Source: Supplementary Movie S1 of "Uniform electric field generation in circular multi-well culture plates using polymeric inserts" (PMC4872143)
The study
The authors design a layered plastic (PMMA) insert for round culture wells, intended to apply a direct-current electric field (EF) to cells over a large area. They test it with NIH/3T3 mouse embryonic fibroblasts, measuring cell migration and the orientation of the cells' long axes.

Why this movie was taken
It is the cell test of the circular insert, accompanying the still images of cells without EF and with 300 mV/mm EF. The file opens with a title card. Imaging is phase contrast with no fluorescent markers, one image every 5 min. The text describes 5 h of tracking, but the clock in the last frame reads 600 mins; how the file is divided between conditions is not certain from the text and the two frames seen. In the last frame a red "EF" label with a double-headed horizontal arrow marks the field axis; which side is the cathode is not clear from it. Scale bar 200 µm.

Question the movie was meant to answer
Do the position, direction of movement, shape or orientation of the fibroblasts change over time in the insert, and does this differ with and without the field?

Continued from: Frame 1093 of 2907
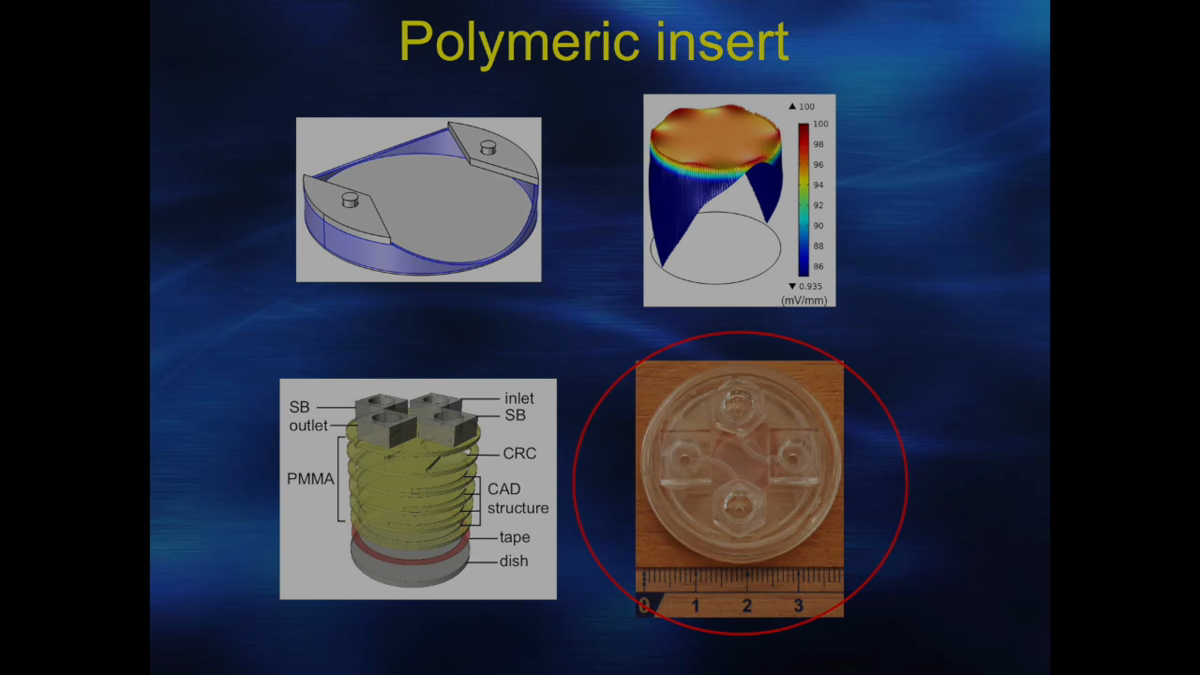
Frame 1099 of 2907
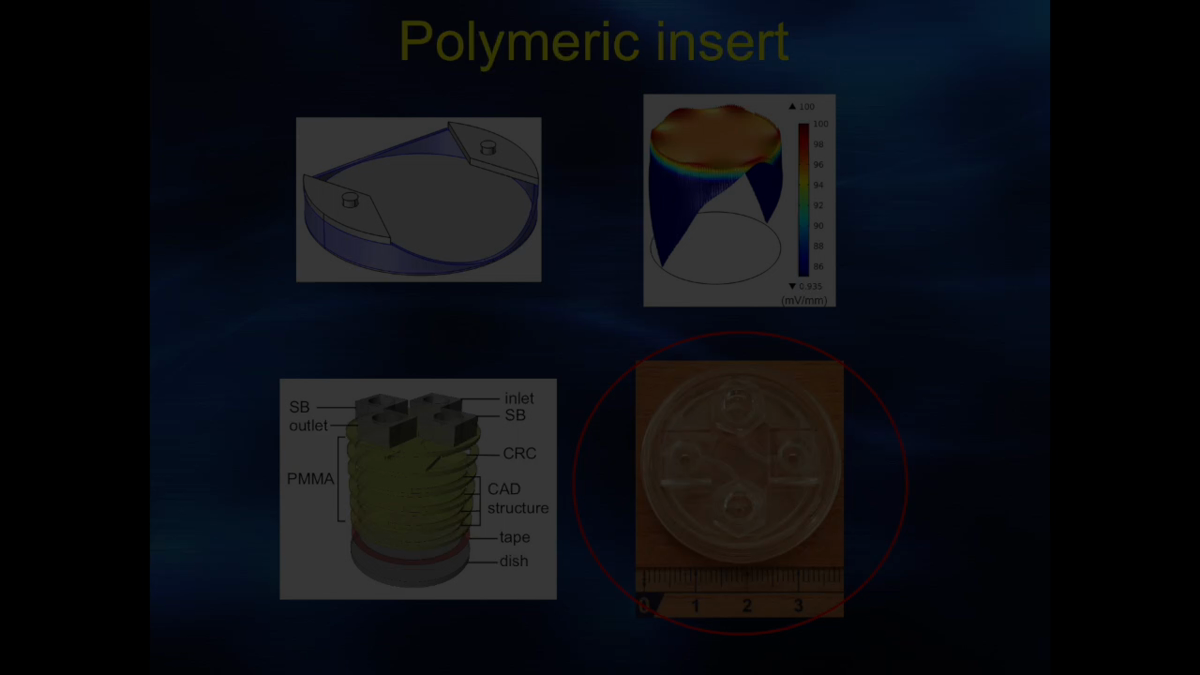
The fibroblasts are still not in view. The device slide has faded almost to black, so no culture time has passed and there is no new evidence of crawling, turning or field sensing.

When the cells appear, their spacing will affect how far each one can reveal its own polarity. In other work, a fibroblast that touches a neighbour often collapses the protrusion at the contact, repolarises and moves off another way, a response called contact inhibition of locomotion. In crowded patches, neighbours can also line up side by side without any field. Isolated cells should therefore give the cleanest reading of an electrical bias, whereas turns just after a collision, or alignment confined to clusters, would probably reflect contact. A field effect would be more convincing if well-separated cells came to share the same axis or heading.

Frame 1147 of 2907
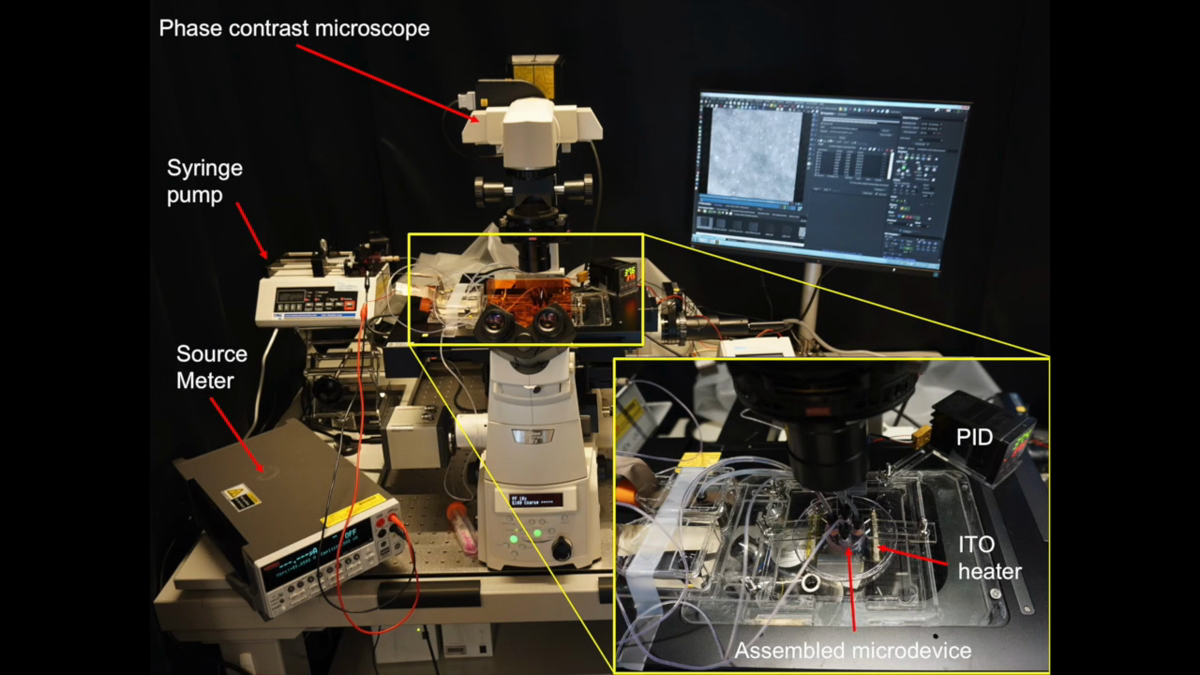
The fibroblasts are kept alive on the microscope by the equipment now shown, but none can be followed yet. This is a still photograph, so no culture time has passed. The monitor shows a speckled field, probably the culture, too coarse to reveal cell shape or heading.

A transparent ITO heater with a PID controller warms the device. Actin assembly, myosin contraction and adhesion turnover all slow in the cold, so steady warmth, presumably near 37 °C, keeps crawling speeds comparable between conditions. Current through the medium also makes heat, which the controller could partly offset, although cells may not match the sensor exactly.

The syringe pump makes medium exchange likely, which weakens my earlier concern about oxygen loss and acidification but keeps shear as a possible orienting cue; its flow rate is unknown. The source meter drives the current, but its display appears to read OFF, so this picture is not evidence that cells are being stimulated.

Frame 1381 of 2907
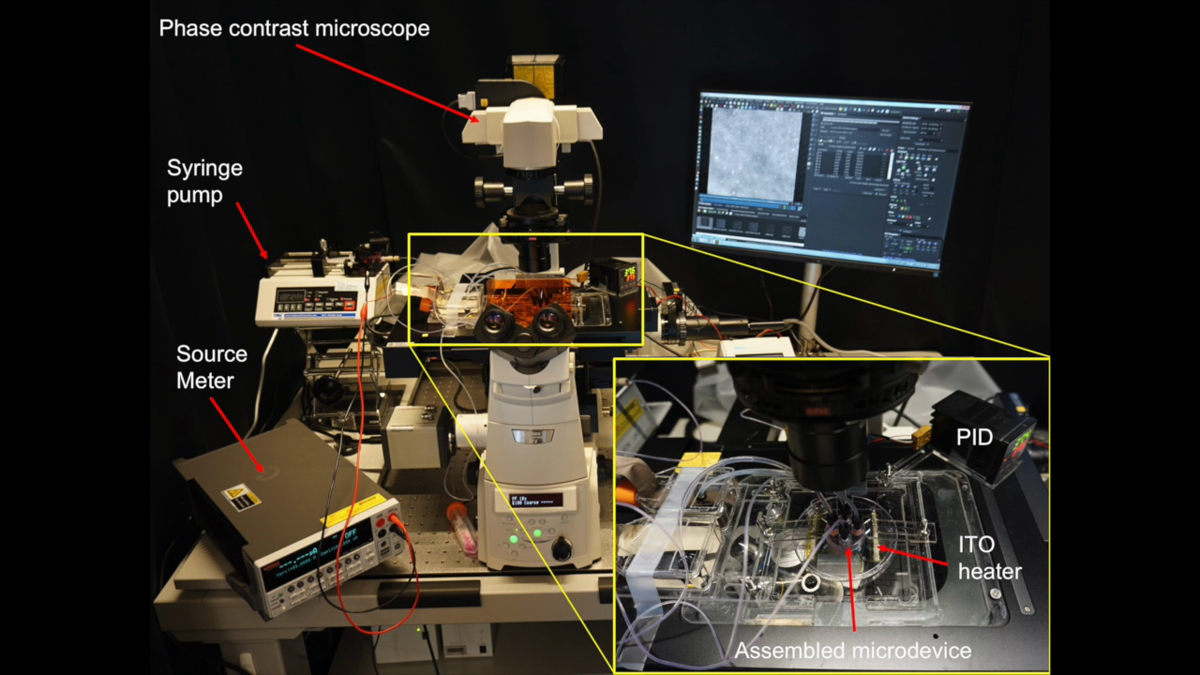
The fibroblasts still cannot be followed and no culture time has passed, but a caption shown during this interval states that a syringe pump supplied fresh medium to the heated devices. Medium exchange, which I had called likely, is therefore part of the method, although its rate and whether it ran continuously or in pulses are not given.

For the cells, renewal would replace glucose and oxygen, carry away acid and, if the medium contains serum, top up growth factors such as PDGF and LPA. In other work these sustain the Rac- and Rho-dependent protrusion and contraction that crawling needs. Flow would probably also wash away secreted signals, weakening any chemical gradients between neighbours. A gradual slowing of all cells would then be harder to blame on exhausted medium, but shear remains a possible orienting cue unless the field-free cells were perfused in the same way.

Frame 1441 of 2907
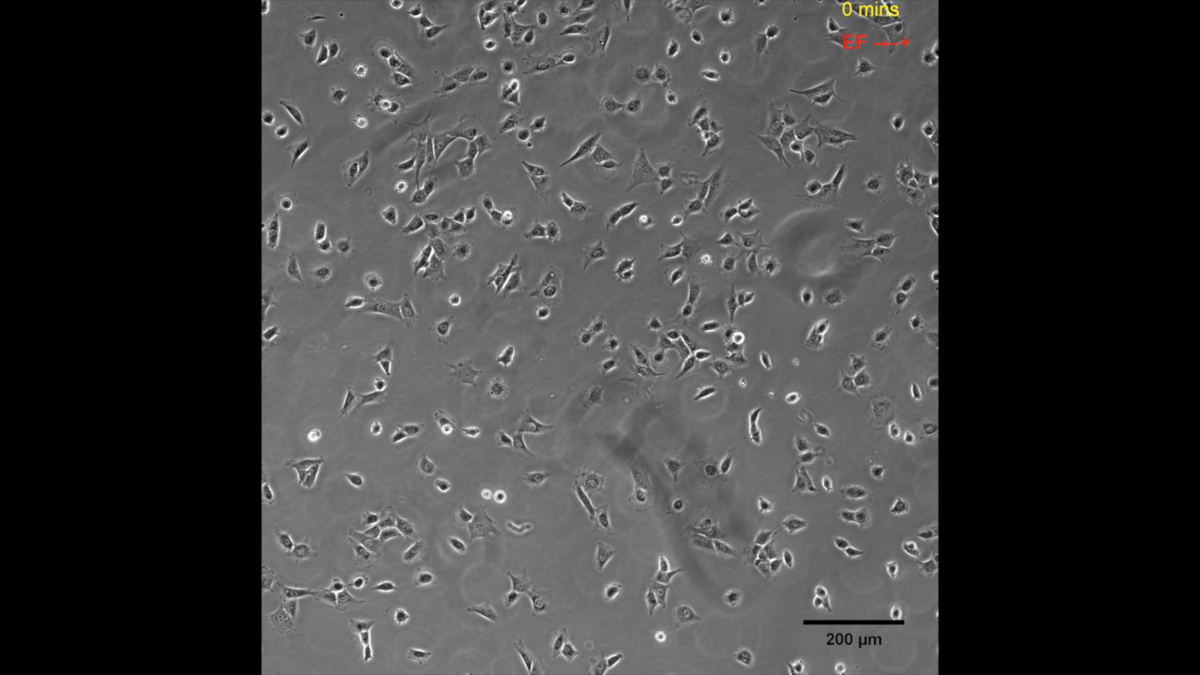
The fibroblasts are finally in view at 0 min, adherent but not visibly organised by the field. Spindle-shaped cells, roughly 60–100 µm long, point in many directions, with only about a quarter of local cell axes within 30° of perpendicular to the field, where chance alone would give a third. Polygonal cells extend several corners at once, so polarity still looks local to each cell. Many others are compact, around 30 µm, some with short spikes all round; they are probably still spreading, with filopodia and young adhesions but no chosen front. At 300 mV/mm, such a cell would have only about 9 mV across it, whereas a long cell lying along the field would have more.

Bright, round cells are few; they could be mitotic, loosely attached or dying, and one close pair may be new daughters. Many cells sit in small clusters, where contact could shape their axes.

The EF label shows an arrow running from a plus sign toward a short minus-like bar, so the cathode lies on the side the arrow points to. In other work 3T3 cells migrate toward the cathode (PMC11231101, PMC5356249), so that is the heading to watch for. Because the field is already labelled, this frame gives a starting state, not a field-free control.

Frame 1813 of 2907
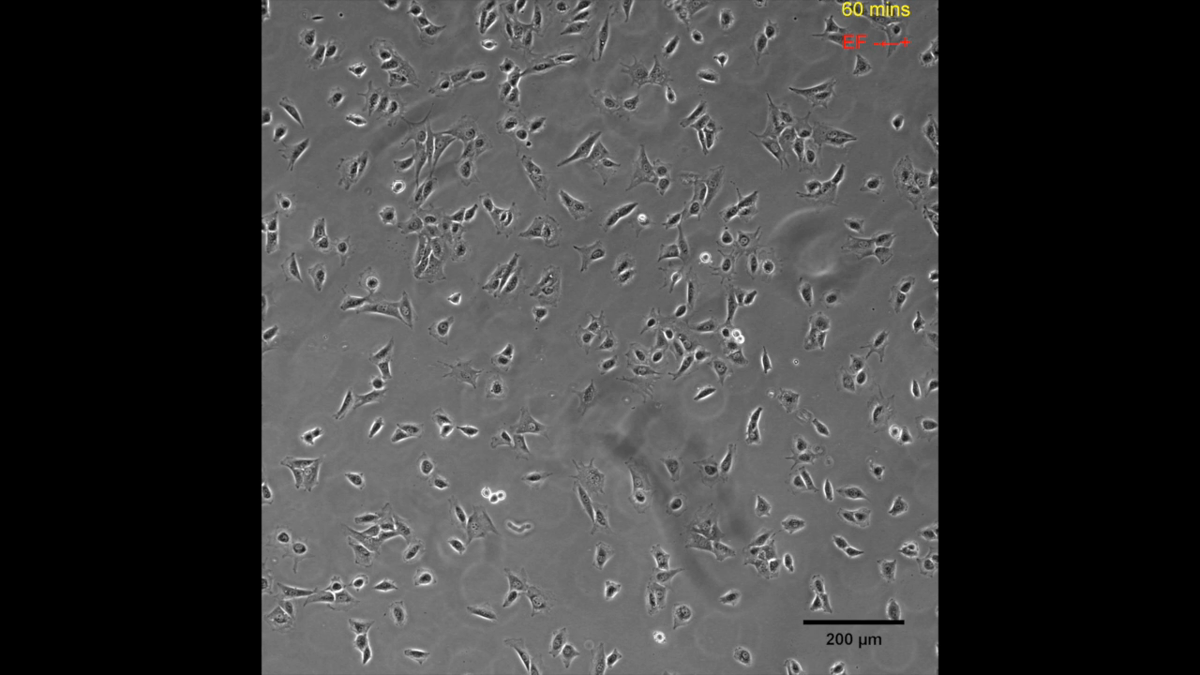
The fibroblasts spend this first hour mostly spreading, reshaping and dividing, with only a weak shared heading. Several compact or spiky cells flatten or lengthen, probably as early protrusions mature into adhesions that support contraction along one axis. Most cell bodies move only a few micrometres, but the movement is not balanced: they shift on average about 2 µm toward the cathode, with a little over three quarters displaced that way, while debris on the floor does not shift along the field. This is a slight electrotactic bias, too small to see cell by cell.

A few cells have lengthened across the field, but others still point along it or obliquely. The share of axes within 30° of perpendicular rises from about 24% to 34%, which is still what chance would give, so this is at most a hint of alignment. A slow start is expected if axis rotation requires adhesions and stress fibres to be rebuilt. In other work 3T3 cells extend cathode-side protrusions within minutes of switching a field on (PMC11980103), so the slow travel here may reflect cells that are still spreading.

At least three bright, round cells split in two by about 20 min, and one resulting pair begins respreading by 60 min, so the cells continue dividing under the field. One member of the round pair I noted divides, making three; that pair was therefore probably not newborn daughters.

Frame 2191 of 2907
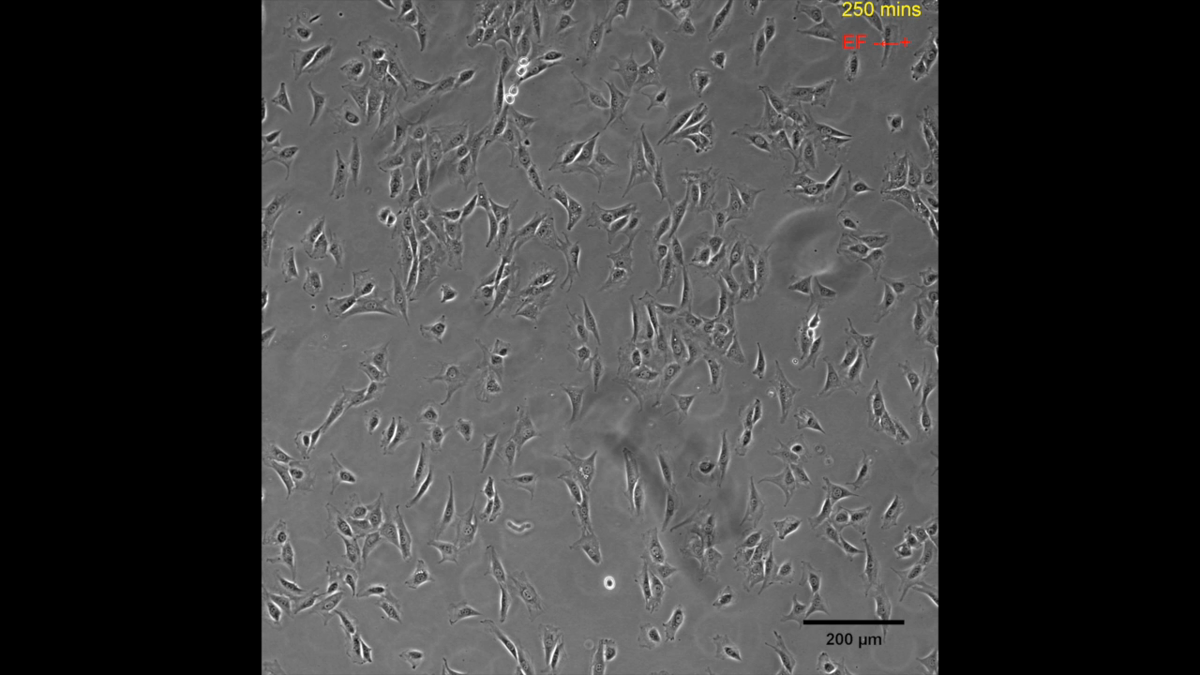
The fibroblasts now show two responses together: they turn their long axes across the field, and they travel toward the cathode. The turn is gradual, modest through 120 min and clearer from 150 to 250 min, as compact cells become spindles roughly perpendicular to the EF arrow; the share of axes within 30° of perpendicular rises from about a third at 60 min to 56% at 250 min. That pace fits rebuilding of adhesions and stress fibres. At 300 mV/mm, a spindle 80 by 15 µm would feel about 24 mV end to end along the field, but only about 4.5 mV across it.

Most cells stay within one cell length of where they were, yet nearly all displacements share a heading: about 94% of tracked cells end nearer the cathode, by 14 µm on average, with little net movement across the field, while floor debris stays nearly still. The rate climbs from about 2 µm/h in the first hour to about 5 µm/h, slow beside 3T3 drift of 14–25 µm/h at 200–400 mV/mm in another device (PMC5356249). Cells lying along the field drift as far as those across it, so the heading does not depend on having aligned first. A perpendicular spindle must therefore travel partly sideways, probably with net protrusion on its cathode-facing flank.

Crowded cells become parallel neighbours. Well-separated cells turn too, apparently less strongly, and drift as far as crowded ones, so contact alone is a poor explanation; shear from perfusion remains possible for the axis. Some cells stay oblique or polygonal.

Proliferation continues: one cell rounds by about 170–180 min and splits by 210 min, and two touching neighbours round from about 220 min and are both pairs by 250 min.

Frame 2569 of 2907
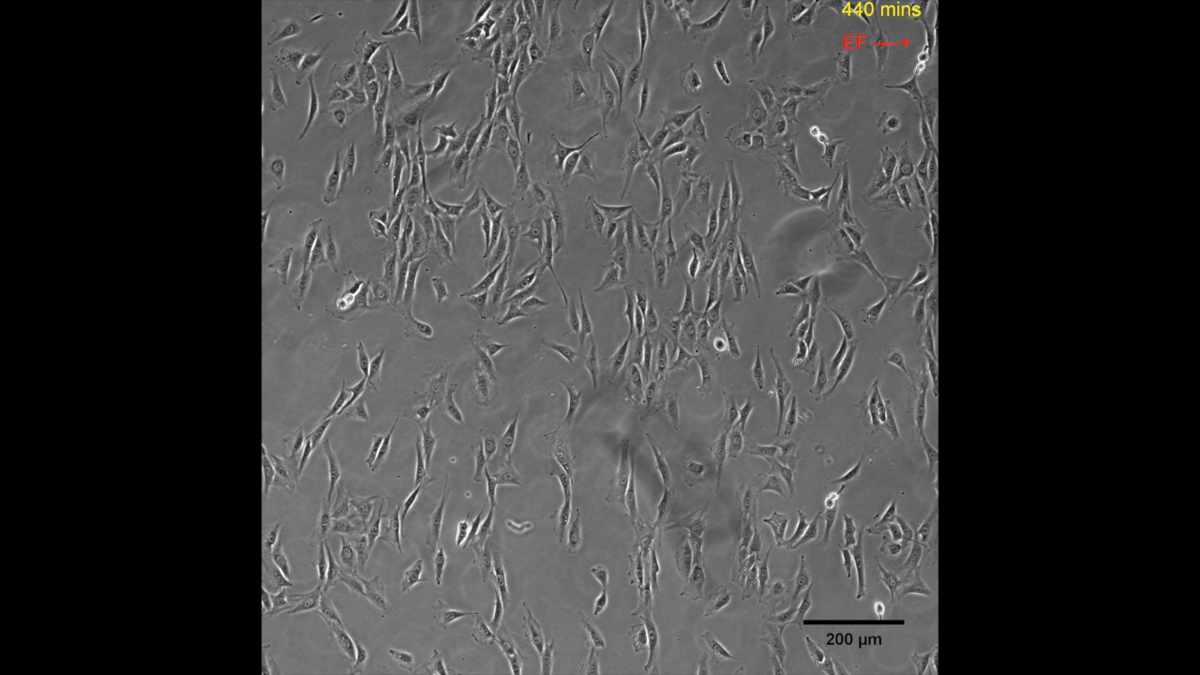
The fibroblasts are consolidating their alignment across the field while drifting steadily toward the cathode. Many compact or oblique cells become slender spindles, and by 340–440 min crowded cells form parallel files perpendicular to the EF arrow; the share of axes within 30° of perpendicular rises from 56% to nearly 80%. Elongation probably stabilises the axis: adhesions mature at the two tips and stress fibres tie them together. Well-separated cells share this axis, but the neatest files lie in crowded patches, where contact probably reinforces the electrical cue. Some polygonal clusters still resist, and shear is not excluded.

Electrotaxis is now well supported. Many recognisable cells stay within a cell length of their 250-min positions, but about 96% of those tracked end nearer the cathode, by 19 µm on average (about 6 µm/h), with almost no net movement across the field and almost none by floor debris. The files therefore advance sideways, so the two long flanks of a spindle cannot be equivalent: the cathode-facing flank probably protrudes and adheres while the anode-facing flank retracts. The field thus sets both an axis and a front, and the front lies on the cell's side, not at its tip. Perfusion, probably running along the spindles, would not readily explain this heading.

A cell that is round at 250 min is two by 260 min, and its daughters lie roughly end to end across the field by 440 min. New rounded cells and pairs suggest division continues, so lasting field damage is not evident.

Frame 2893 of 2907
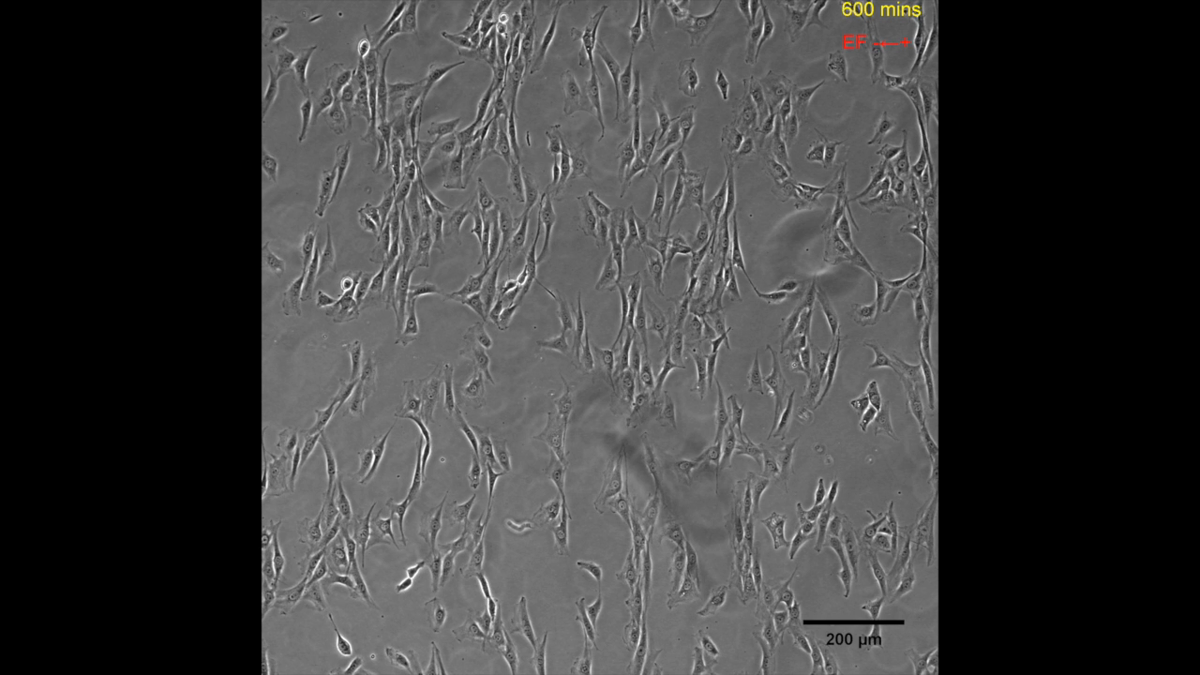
The fibroblasts now mainly maintain their alignment across the field, even through division, and keep drifting toward the cathode. Slender spindles join into longer end-to-end files, but the share of axes within 30° of perpendicular stays at nearly 80%, so orientation has reached a plateau. Migration has not stopped with it: about 98% of tracked cells end nearer the cathode than at 440 min, by 16 µm on average, still close to 6 µm/h, while fixed debris stays put. Electroalignment and electrotaxis are therefore both clear, and the movement is slow and sideways to the long axis.

One spindle still elongated at 490 min is round by 520 and two cells by about 530; by 570–600 its daughters are thin and lie roughly along its old axis. A second aligned cell rounds by 520–540 min, splits by 550, and its daughters are stretching end to end across the field by 600. A third, oblique cell rounds and splits by about 580 min, and its daughters lie obliquely too, which fits inheritance of the mother's axis better than direct sensing of the field. In other work, retraction fibres left by a rounding cell guide spindle positioning and keep a memory of its interphase shape (PMC7614879).

The axis is not absolute: some daughters lie obliquely and a few polygonal clusters persist. With no field-free culture seen, contact and perfusion shear remain possible contributors to the axis, but neither readily explains a shared cathodal heading.

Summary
Fibroblasts crawl and elongate by coupling actin protrusion, integrin adhesion and myosin contraction; the field probably biases this at the cell surface, by membrane protein redistribution or ion-channel, calcium and Rho-GTPase signalling, none of it visible here. At 0 min, many cells were compact or still spreading, and the elongated ones pointed in many directions. During the first hour they mostly spread, reshaped and divided, with a weak drift of about 2 µm toward the cathode. Two responses then grew together. A shared axis across the field emerged, with the share of cell axes within 30° of perpendicular rising from about a third at 60 min to 56% at 250 min and nearly 80% at 440 min, then holding to 600 min. Cells also migrated toward the cathode at about 5–6 µm/h, reaching a mean net shift of about 50 µm by 600 min. The slow turn suits rebuilding of adhesions and stress fibres, and the axis reduces the voltage drop along each cell. Cells kept dividing, some daughters re-elongated along the old axis, and some polygonal clusters never fully aligned.

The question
The movie answers most of it for cells in the field. Shape and orientation clearly changed: mixed axes at 0 min (frame 1441) became slender spindles mostly across the EF arrow by 600 min (frame 2893), with the main change around frames 2191–2569. Direction of movement was also shared: nearly all cells followed for the whole 600 min ended nearer the cathode, the side the EF arrow points to, with almost no net movement across the field, while floor debris shifted less than 1 µm along it. The drift is easy to miss because it is usually under one cell length in each interval. Whether this differs without the field is not answered, because every cell sequence carried the EF label; the earlier frames show only titles, device and equipment. Ageing of the culture, crowding and perfusion shear could contribute to the axis, but none readily explains a uniform cathodal heading, which matches other work on 3T3 cells (PMC11231101, PMC5356249).

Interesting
1. Spindles lie across the field yet move toward the cathode, so they travel sideways, and cells still lying along the field drift just as far. Axis and heading may be set by separate pathways, with a front on the long flank. I am confident of the movement, unsure of the mechanism. Test: reverse the polarity after alignment; the heading should flip while the axis stays, and actin and adhesion markers should show which flank protrudes.

2. Daughters often lengthen along the mother's axis (520–600 min), including an oblique mother whose daughters stayed oblique. Retraction fibres may carry orientation through mitosis. I am confident in the individual examples, unsure of the mechanism. Test: switch the field off at rounding and compare daughter axes, with adhesion and spindle markers.

3. Many cells were compact at the start and aligned as they lengthened, whereas some polygonal clusters resisted. The field may select an axis during spreading more readily than it rotates an established one, and cell–cell tension may oppose it. I am moderately sure of the pattern, not the cause. Test: apply the field to freshly plated and fully spread cells, tracking isolated and clustered cells separately, with and without mild myosin inhibition.

